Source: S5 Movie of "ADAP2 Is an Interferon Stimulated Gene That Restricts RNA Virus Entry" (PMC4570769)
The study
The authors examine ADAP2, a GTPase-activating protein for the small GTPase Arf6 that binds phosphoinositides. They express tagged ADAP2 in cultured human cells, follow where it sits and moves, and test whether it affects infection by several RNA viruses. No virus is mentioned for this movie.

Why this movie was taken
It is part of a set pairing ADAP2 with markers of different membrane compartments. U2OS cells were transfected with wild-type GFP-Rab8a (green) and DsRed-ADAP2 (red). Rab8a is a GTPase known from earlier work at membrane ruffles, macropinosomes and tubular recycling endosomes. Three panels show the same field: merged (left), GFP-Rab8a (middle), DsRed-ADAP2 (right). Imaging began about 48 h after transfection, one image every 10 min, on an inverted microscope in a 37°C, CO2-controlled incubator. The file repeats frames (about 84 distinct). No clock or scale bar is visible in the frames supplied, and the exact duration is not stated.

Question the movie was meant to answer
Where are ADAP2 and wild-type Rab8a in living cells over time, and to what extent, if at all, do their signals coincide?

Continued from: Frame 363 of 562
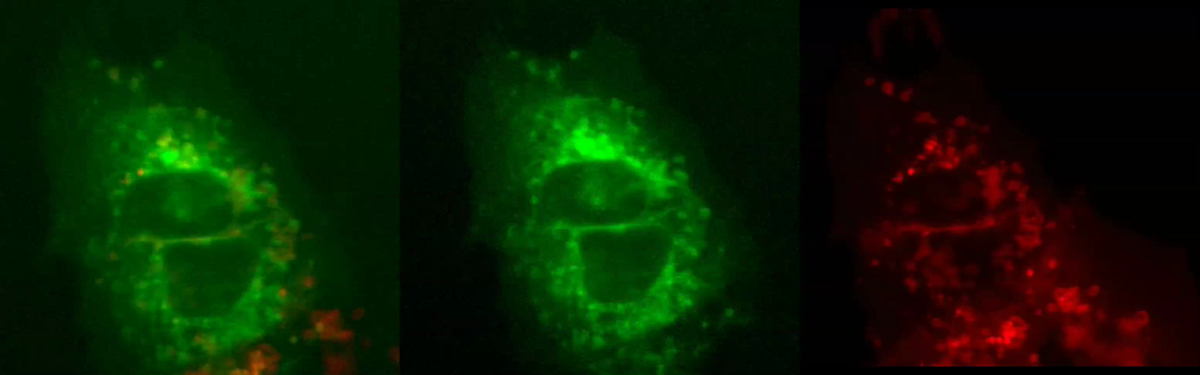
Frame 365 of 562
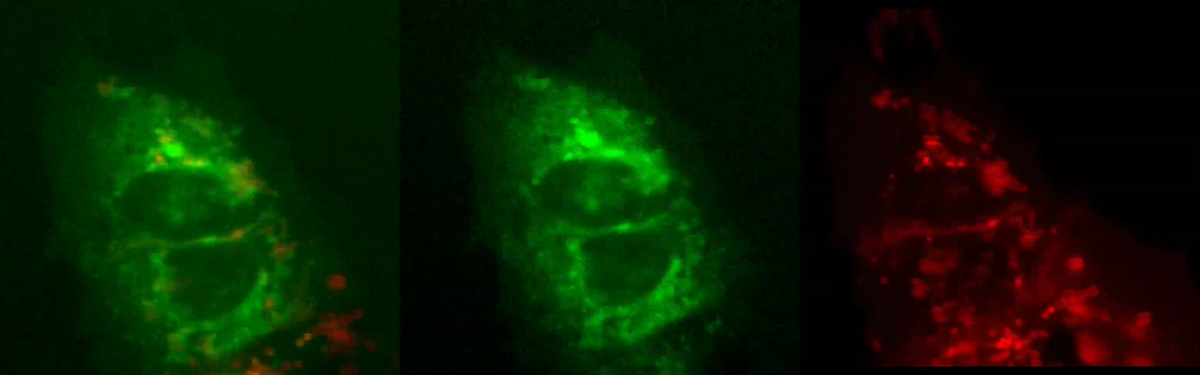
The cell reorganises its endosomes and its outline in a single step, probably one 10-min interval. At the upper notch, the separate small vesicles give way to one elongated cluster. ADAP2 dominates its outer end and Rab8a its inner tail, with limited overlap between. The vesicles may have gathered or fused, or newer ones may have replaced them; either way the coats stay unevenly distributed. The ADAP2 arch there barely changes, so this margin is steadier than the vesicles beneath it.

Vesicle-rich, Rab8a-bright cytoplasm now reaches the notch behind a straighter side, suggesting that the thick part of the cell shifted. Dimmer Rab8a continues beyond it, so the cell's own margin need not have moved. Above the upper nucleus, the Rab8a core shrinks while ADAP2 packs into bunched bodies, the largest to one side, although detail is soft just after the step. ADAP2 rings at the internuclear line's end give way to a hooked strand, perhaps collapsed or tubulated vacuoles.

Below, Rab8a-rich cytoplasm ends at a sharp diagonal edge with mostly Rab8a-poor ADAP2 bodies beyond, strengthening the case for a neighbouring cell, though a few Rab8a vesicles lie there too.

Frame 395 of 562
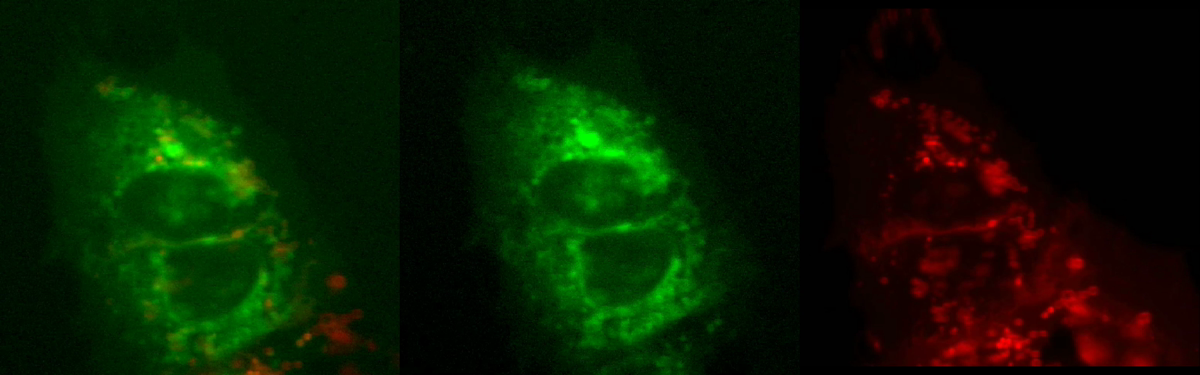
Neither protein redistributes: the mixed cluster at the upper notch, Rab8a's dense core and the hooked ADAP2 strand all hold their places. This is most likely one image held again, so it says nothing about how long the coats last. The picture only regains fine detail lost to compression just after the last step.

That detail sharpens two readings. ADAP2 beside and above the upper nucleus resolves into bunched small beads, so these masses are probably clusters of endosomes rather than swollen or fused compartments. Rab8a lies among these beads, but overlap in such a bunch could come from neighbouring vesicles as easily as from a shared membrane.

Dim Rab8a also extends beyond the straight side into a thin, pointed sheet. That side is therefore where thick, vesicle-rich cytoplasm ends, not the cell's margin.

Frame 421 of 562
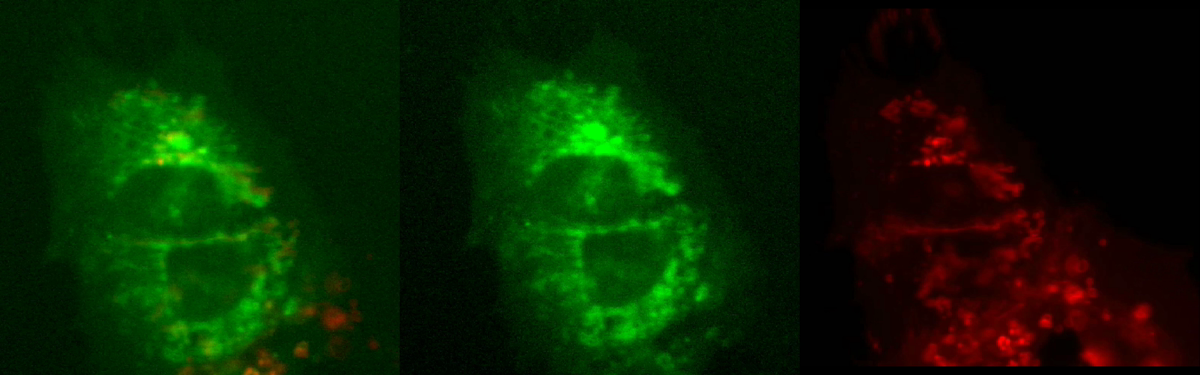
The endosomes reorganise around the upper nucleus in one early step, probably one 10-min interval, followed by repeats. Rab8a's core enlarges and joins bright bodies along the nuclear rim, while short processes fan outward from it. This layout suggests endosomes and recycling tubules arranged on microtubules around an organising centre, though microtubules are unlabelled and focus could add to the core's apparent growth.

On the nucleus's flank, ADAP2's bunched beads give way to near-parallel strands alongside an elongated Rab8a mass. They may be tubulating or aligned endosomes, but movement during exposure could draw out beads too. In the merge the signals interleave more than coincide, so shared surroundings are better supported than a shared membrane.

The mixed cluster at the notch has also gone. ADAP2 now outlines boxier bodies slightly deeper, among scattered Rab8a vesicles, consistent with inward movement or replacement. ADAP2's arch persists, so that margin again outlasts the compartments beneath it. ADAP2's hooked strand contracts to a compact group, so it was transient.

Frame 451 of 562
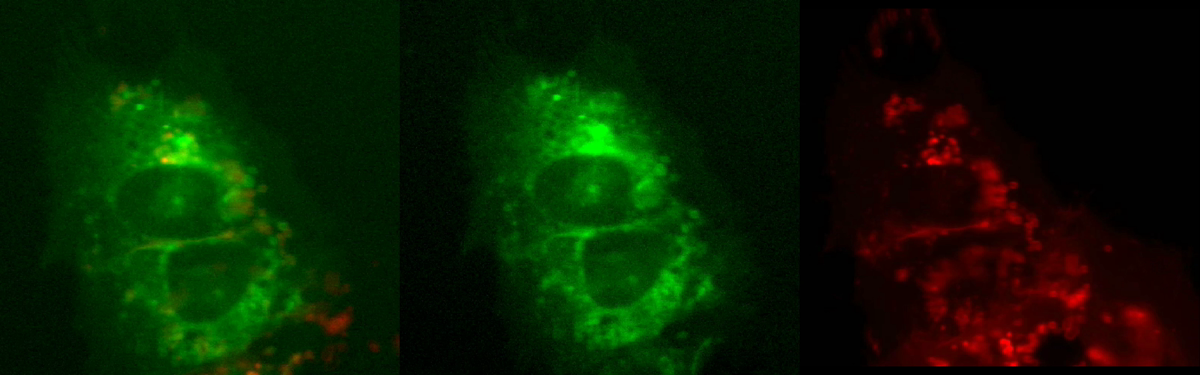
The endosomes beside the upper nucleus round up in one early step, probably one 10-min interval, and then the image repeats. On the flank, the elongated Rab8a mass gives way to a plump, roughly round body that fits into a dent in the nuclear outline, with small separate vesicles outside it. ADAP2's near-parallel strands become a lumpy cluster there, so the strands were transient, and the merge shows ADAP2 overlapping the round body. It could be a swollen vacuole carrying both proteins or a tight group of endosomes; Rab8a shows no clean limiting ring to decide.

Rab8a's core tightens against the nuclear rim and its fanning processes disappear, as if tubules had retracted or detached, though softer detail elsewhere suggests that focus contributes. ADAP2 beads sit mainly beside this core, with overlap at its edge. Nearer the notch, ADAP2 forms two separate clusters with weaker Rab8a, while a bright Rab8a spot between them lacks ADAP2, so coat proportions still differ between neighbours. ADAP2's arch persists, and a compact ADAP2 spot with little Rab8a has appeared at the tip of the arm where ring-like bodies formed earlier, possibly a new compartment starting at the same site.

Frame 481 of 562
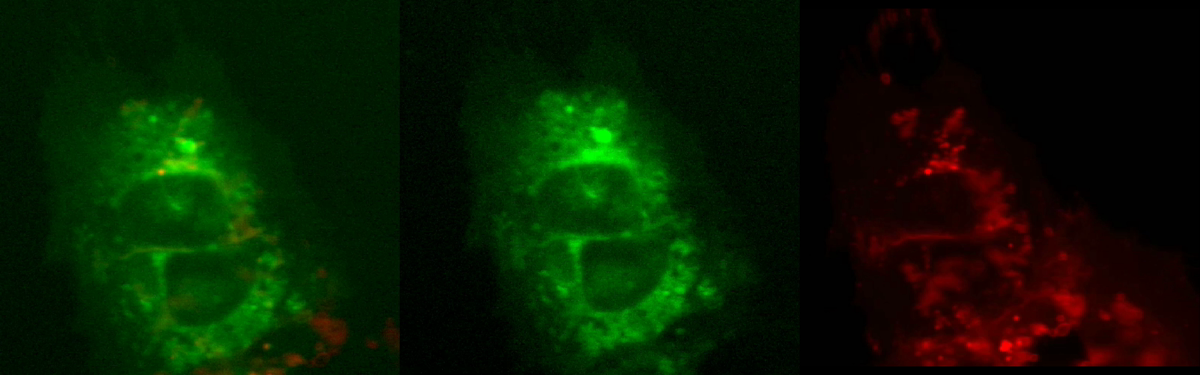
Rab8a's main perinuclear pool divides in one step, probably one 10-min interval, and the image then repeats. The single core gives way to a compact, rounded body and a separate crescent along the upper nucleus's rim, as if a tight recycling or Golgi-adjacent cluster had reorganised. ADAP2's clusters above become an oblique string of beads ending beside that rim. The merge shows overlap around both parts, but ADAP2 does not form a matching crescent.

The plump Rab8a body on the flank has gone, its dent in the nucleus has smoothed out, and small, partly ring-like Rab8a vesicles occupy its place. This suggests a loose group dispersing or a vacuole fragmenting, though blurrier ADAP2 nearby means the body may simply have left the focal plane.

Rab8a's spot within the upper nucleus's outline now sends a fine strand toward the rim, so it is probably cytoplasm in a nuclear fold, or tubules above or below the nucleus. ADAP2's arch persists. The spot at its arm's tip has gone, and a similar one with little Rab8a sits further in, at the cell margin. The spot may have moved inward, as a new macropinosome would, but a fresh one would look the same.

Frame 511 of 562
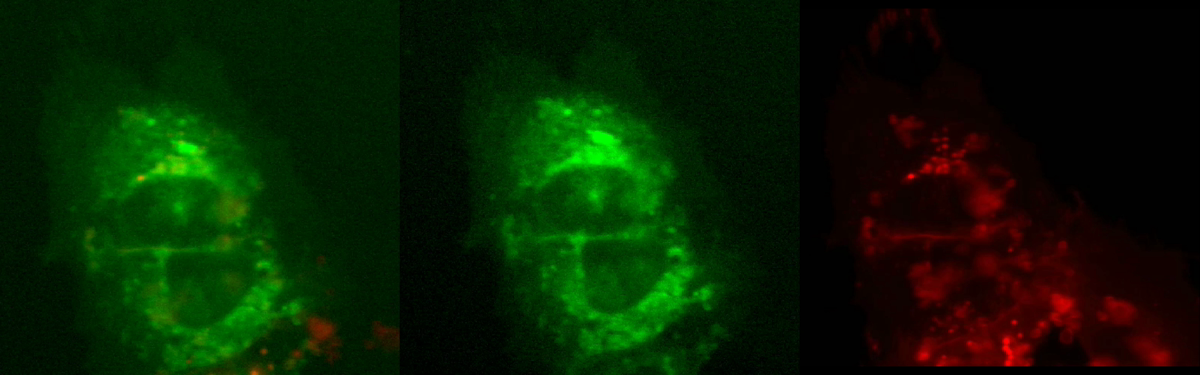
Rab8a's two perinuclear pools draw back together in one early step, probably one 10-min interval, and the image then repeats. The crescent thickens into a wedge against the upper nucleus and nearly meets the compact body, now elongated, so last note's division was probably a loose regrouping within one recycling or Golgi-adjacent area. ADAP2 resolves into a fan of small beads over this wedge, some in a row along the nuclear rim, and the merge shows stronger overlap there. ADAP2 still keeps its beaded form and is largely missing from the brightest Rab8a body, so the two more likely share a neighbourhood than one uniform membrane.

On the flank, a blurred ADAP2 mass with diffuse Rab8a again presses into the nucleus, which makes it more likely that the earlier plump body had only left the focal plane.

Both proteins also mark vesicles at the far end of the straightened internuclear line. The ADAP2 spot beneath the arch has gone, while the arch persists.

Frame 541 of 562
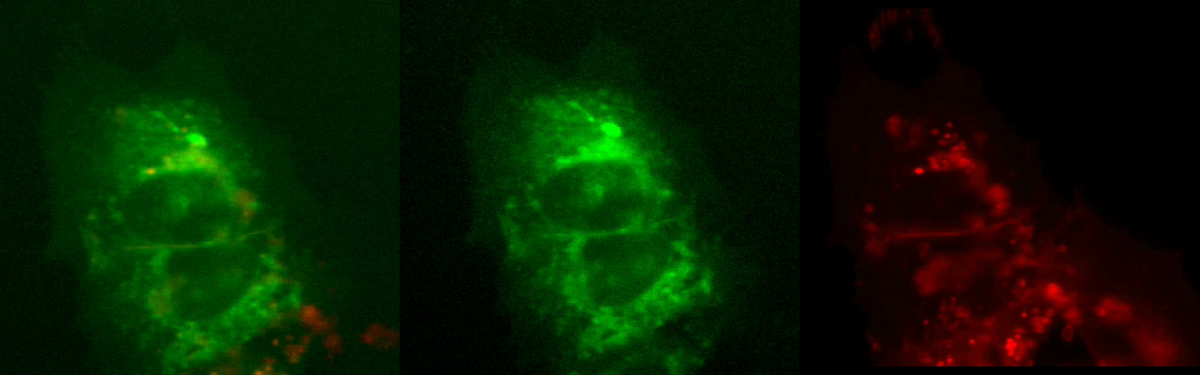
Rab8a's compact perinuclear body rounds up and brightens in one step, probably one 10-min interval, and a thin, straight Rab8a process now points outward from it toward the notch. ADAP2 has no matching line, and the merge shows little ADAP2 on the body itself. A recycling tubule drawn out along a microtubule would look like this and fits Rab8a's known role. A short cilium is possible, since Rab8a enters cilia in other cells, but nothing here identifies one.

Rab8a's wedge flattens along the nuclear rim, where ADAP2 beads still coincide with it, so overlap remains confined to one side of this area. Nearer the notch, Rab8a vesicles fade into diffuse signal while an ADAP2 cluster persists with little Rab8a. On the flank, ADAP2's blurred mass becomes a chain of rounded bodies as Rab8a thins, though focus may contribute. The internuclear line bows and sends out a thin tail as both nuclei reshape, again fitting squeezed cytoplasm. ADAP2's arch persists.

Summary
ADAP2 binds phosphoinositides and acts on Arf6. Rab8a cycles between cytosol and membranes, and in other work drives recycling tubules. Here each protein labels a moving set of vesicles, and the two sets only partly overlap.

At the start (frame 1), Rab8a crowds on vesicles around two nuclei, while ADAP2 also marks swollen, Rab8a-poor bodies toward the lower right. From frames 91 to 299, ring-like compartments, probably macropinosomes, appear at the upper notch. They carry ADAP2, and many also carry Rab8a. By frame 331 small vesicles have replaced the boxy compartment, and by 365 an unevenly coated cluster has replaced those. Rab8a's perinuclear pool repeatedly gathers and spreads. At 541 it is a compact body with a thin process; in the very last image (562) that process has gone and the body joins the pool below.

The file holds only 18 different images, each shown for about 33 frames. At the stated 10 min that is about 170 min. A companion movie's clock advances 7 min per image, so the interval is uncertain. Repeated frames are not evidence of stability.

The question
The movie answers this partly. ADAP2 sits on perinuclear vesicles, ring-like compartments and an arch around the notch. Rab8a sits on perinuclear vesicles, a dense core and thin processes. They coincide on a subset: local signals correlate at about 0.4 to 0.5 across the cell throughout, against about zero when one is shifted. The clearest cases are isolated compartments near the notch: the rings at 151, the loop at 211, the boxy body at 299 and three small vesicles at 331, where crowding cannot explain the match. Mismatched loops at 271 probably moved between exposures. Above the upper nucleus, correlation falls from 0.5–0.7 before frame 397 to about 0.4 afterwards, as Rab8a concentrates in a core that ADAP2 largely avoids; focus may contribute. ADAP2 bodies at lower right say little, since they probably lie in a neighbour with almost no Rab8a. One field, overexpression and sparse imaging cannot establish frequency, duration or order. For comparison, a companion movie with GTP-locked Rab8a (Q67L) shows extensive overlap on large clustered vesicles.

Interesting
1. ADAP2's arch around the notch holds nearly the same place and shape throughout, while ring-like compartments repeatedly appear at the tip of one arm (91, 121, 181, 211, 241, 271, with a spot at 451). Its fixed form suits a stable edge or adhesion better than a ruffle, with uptake concentrated at one end. Persistence is fairly certain; function is a guess, and no uptake was seen. Test: fluorescent dextran, a membrane dye, an adhesion marker and PI(4,5)P2 and Arf6 reporters, imaged every few seconds.

2. Thin Rab8a processes without matching ADAP2 lead inward from the notch compartments (211, 271, 299) and from the compact body (541), each gone within an image or two. They may be recycling tubules, or tubules drawn inward from uptake cups, which carry Rab8a in macrophages (PMC8203412); a cilium is less likely at 541. Confidence is low. Test: label MICAL-L1, pericentrin and Arl13b, image every few seconds, then depolymerise microtubules.

3. Both proteins mark a line between two tightly apposed nuclei, which bows as they reshape. It probably shows squeezed cytoplasm in a binucleate cell, so overlap there need not mean shared membrane. Confidence is moderate. Test: a soluble fluorescent protein, a lamin marker and a membrane dye, with confocal sections.

